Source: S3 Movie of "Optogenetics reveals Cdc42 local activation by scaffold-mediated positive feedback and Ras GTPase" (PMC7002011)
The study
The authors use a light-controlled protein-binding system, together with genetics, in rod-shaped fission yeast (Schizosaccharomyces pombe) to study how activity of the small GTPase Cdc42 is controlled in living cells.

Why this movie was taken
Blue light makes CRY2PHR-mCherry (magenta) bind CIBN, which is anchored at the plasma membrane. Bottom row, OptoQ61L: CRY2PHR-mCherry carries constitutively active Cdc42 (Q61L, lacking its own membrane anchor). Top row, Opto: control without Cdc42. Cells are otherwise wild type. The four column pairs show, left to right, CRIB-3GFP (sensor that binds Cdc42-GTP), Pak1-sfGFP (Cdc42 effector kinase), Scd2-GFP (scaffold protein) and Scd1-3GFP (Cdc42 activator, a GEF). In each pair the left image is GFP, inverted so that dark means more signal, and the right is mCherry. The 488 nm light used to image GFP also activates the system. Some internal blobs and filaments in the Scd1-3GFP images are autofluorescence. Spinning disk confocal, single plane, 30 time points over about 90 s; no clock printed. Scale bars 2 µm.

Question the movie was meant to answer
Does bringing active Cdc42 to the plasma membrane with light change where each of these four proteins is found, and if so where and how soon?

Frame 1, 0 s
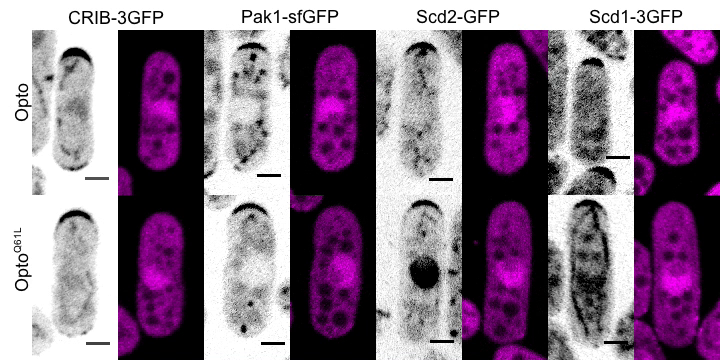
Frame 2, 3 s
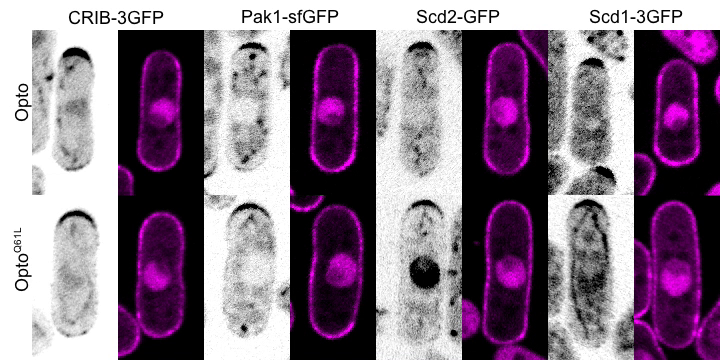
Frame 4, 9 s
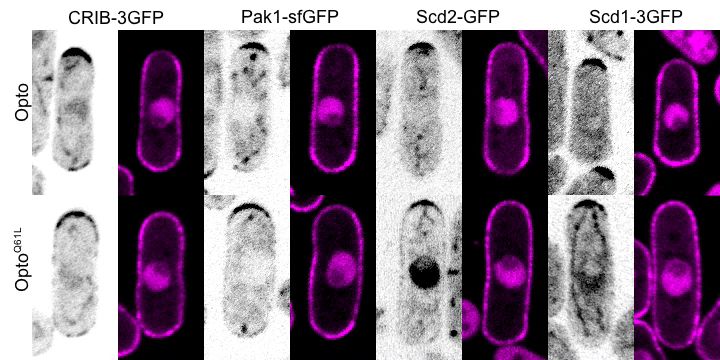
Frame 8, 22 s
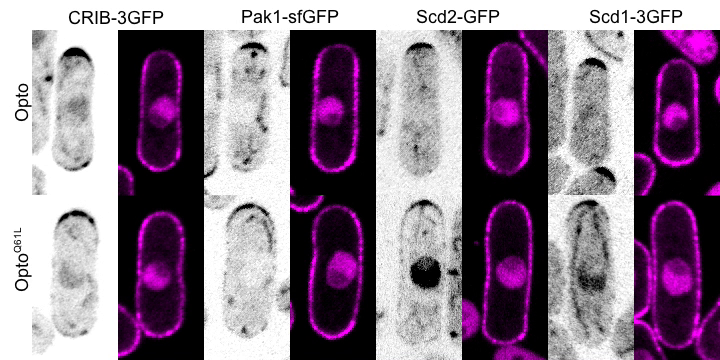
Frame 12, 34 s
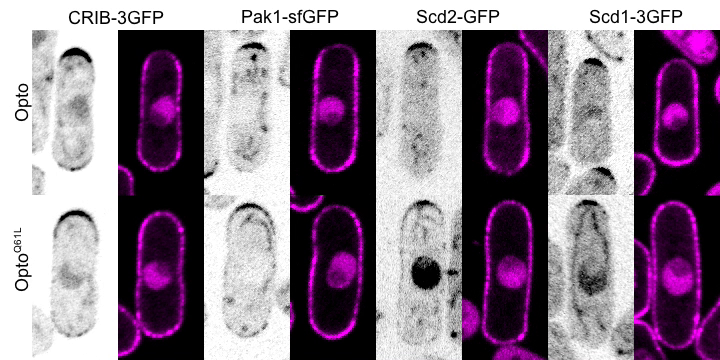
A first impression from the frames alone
Nuclear Q61L traps Scd2 but not the other two direct Cdc42-GTP binders. Seen: Scd2 fills the OptoQ61L nucleus before any visible light recruitment, sparing a zone where CRY2PHR-Q61L is also low. The Pak1 nucleus stays pale and nuclear CRIB is no stronger than in the control. CRIB and Pak1 also bind Cdc42-GTP, so nuclear Q61L alone does not predict which partner accumulates. Inference: Scd2 may normally shuttle through the nucleus and be retained there, while Pak1 is kept out by size or export. Alternatively, Scd2 and Q61L co-assemble. The nucleus would then be a membrane-free test of which polarity proteins form a complex. The Scd2 enrichment may already be known to the authors; the selectivity is the part worth a second look.

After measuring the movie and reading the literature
Active Cdc42 traps Scd2, not Pak1, in nucleus
In the one filmed yeast cell showing it, the scaffold Scd2 fills the nucleus when permanently active Cdc42 is there, while in sister cells the kinase Pak1 stays out and the CRIB sensor is no more nuclear than usual; the authors already reported the Scd2 part.

What cannot be tested here comes first: no export block, FRAP or altered bait exists in these files, and the movie has one cell per condition. So the selectivity rests on one pair of cells per protein.

Within that limit the observation holds. Before light has moved the CRY2 fusion, the nucleus of the OptoQ61L cell is full of Scd2: nucleus/cytosol at least 2.75, against 0.71 in the control. The ranges stay far apart when the regions are moved (2.53-3.15 against 0.51-0.68). The true value is higher, because the nucleus is clipped at display black. Pak1 is equally pale in both nuclei and CRIB is not raised. Bait level is similar in all four cells. The spared zone inside the nucleus proves little, since CRIB and control Scd1 spare it too.

The central part is not new. The paper says that Q61L sequesters Scd2 in the nucleus and concludes that Scd2 binds GTP-locked Cdc42 away from the membrane. Controls the first reader proposed are already in its figures: GDP-locked and wild-type Cdc42 do not give the effect (Fig 3E). The Scd2 fragment lacking the Cdc42-binding SH3 domains is not gathered, while the SH3 half and a mutant that cannot bind Scd1 are (Fig 5D). Asked by a reviewer, the authors blamed a cryptic import signal in CRY2PHR and called nuclear CRIB an artefact. The supplementary plots of this experiment (S4-S7) show cell sides only.

The contrast between partners is visible in Fig 3C but not discussed in the passages I read. It has an ordinary explanation, which I infer: a later paper from the lab lists Scd2 and CRIB, not Pak1, as weakly nuclear in normal cells, and another group calls nuclear CRIB unrelated to Cdc42. Pak1 probably has no access, and CRIB's own pool hides any effect. Competition by Scd2 is unlikely, because without Scd2 Pak1 is still out and CRIB still not raised (1 pair each). Retention and co-import remain open; the first reader's 'co-assembly' is not a true alternative, since retention requires binding.

Two additions of mine weakened on checking. Scd1 looked higher in the OptoQ61L nucleus (1.39 against 0.91), but ranges overlap. Scd2 looked more nuclear than its bait, but the difference depends on placement. Overall: a real effect, already reported, with a likely ordinary reason for its selectivity.

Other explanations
1. Co-import: cytosolic Scd2 binds CRY2-Q61L and rides in on its suspected cryptic NLS (authors' idea for the bait). For: Q61L is also cytosolic. Against: the same ride should carry Pak1, unless Pak1 is exported or binds poorly in the cytosol. About 0.4; untested.
2. Pak1 kept out because Scd2 occupies nuclear Q61L. Against: without Scd2, Pak1 is still out, 0.29 vs 0.37, 0.52 vs 0.43; 1 cell each. About 0.04.
3. CRIB unchanged because Scd2 occupies nuclear Q61L. Against: without Scd2, CRIB is still not above control, 1.75 vs 2.43; 1 cell each, different expression possible. About 0.08.
4. Different Q61L dose. Against: mCherry 163-190. About 0.03.
5. Display or autofluorescence artefact. Against: Scd2 ranges do not overlap and the result recurs in Figs 3C, 3E and 5D. About 0.02 for Scd2, about 0.5 for the Scd1 difference.
6. Scd2 brought in by Scd1. Against: K463A is strongly nuclear. About 0.02.

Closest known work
PMC7002011 (source, opened): nearest. Same Scd2 trapping, stated and interpreted. What is left: the CRIB/Pak1 contrast is pictured but not discussed in passages read, and nuclear ratios are not plotted.
PMC7565336 (opened at passages, same lab): Scd2 and CRIB normally weakly nuclear, Pak1 not listed. Same proteins; differs in using CRY2-Cdc42 without Q61L and studying cell sides. Supplies the ordinary reason for the selectivity.
PMC5106388 (opened at passages): nuclear CRIB signal is unrelated to Cdc42. Same reporter type; no nuclear Cdc42 bait.
PMC2965673 (opened at passages): Candida Rac1 accumulates in the nucleus whether active or inactive. Nuclear Rho GTPase, but no scaffold trapping in passages read.
PMC3044755 and PMC7409549: search openings only, not opened.

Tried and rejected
- Rising N/C as import kinetics: rejected; nucleus clipped, cytosol fades, control ratios rise too.
- Spared nuclear zone as proof of binding: rejected; control Scd1 and CRIB spare it too.
- Scd2 more nuclear than its bait (2.75 vs 1.93): withdrawn; 2.71 vs 2.44 with overlapping ranges, larger in 74% of placements.
- Scd1 co-trapped by Scd2: downgraded; ranges overlap, and a faint nucleus is visible in one scd2-K463A cell without optogenetics.
- Scd2 competition as cause of Pak1 or CRIB absence: not supported by S4.
- First masks leaked into neighbours and some leakage remained in a check (Scd1 OptoQ61L); discs avoid this. The a check background for Opto Scd1 fell on a neighbour and was moved in a check. The scd2-deletion OptoQ61L Pak1 background in a check is high (53), so that 0.29 is less certain.
- Literature searches for nuclear Scd1, Pak1 export, Scd2 and exportin: nothing closer.

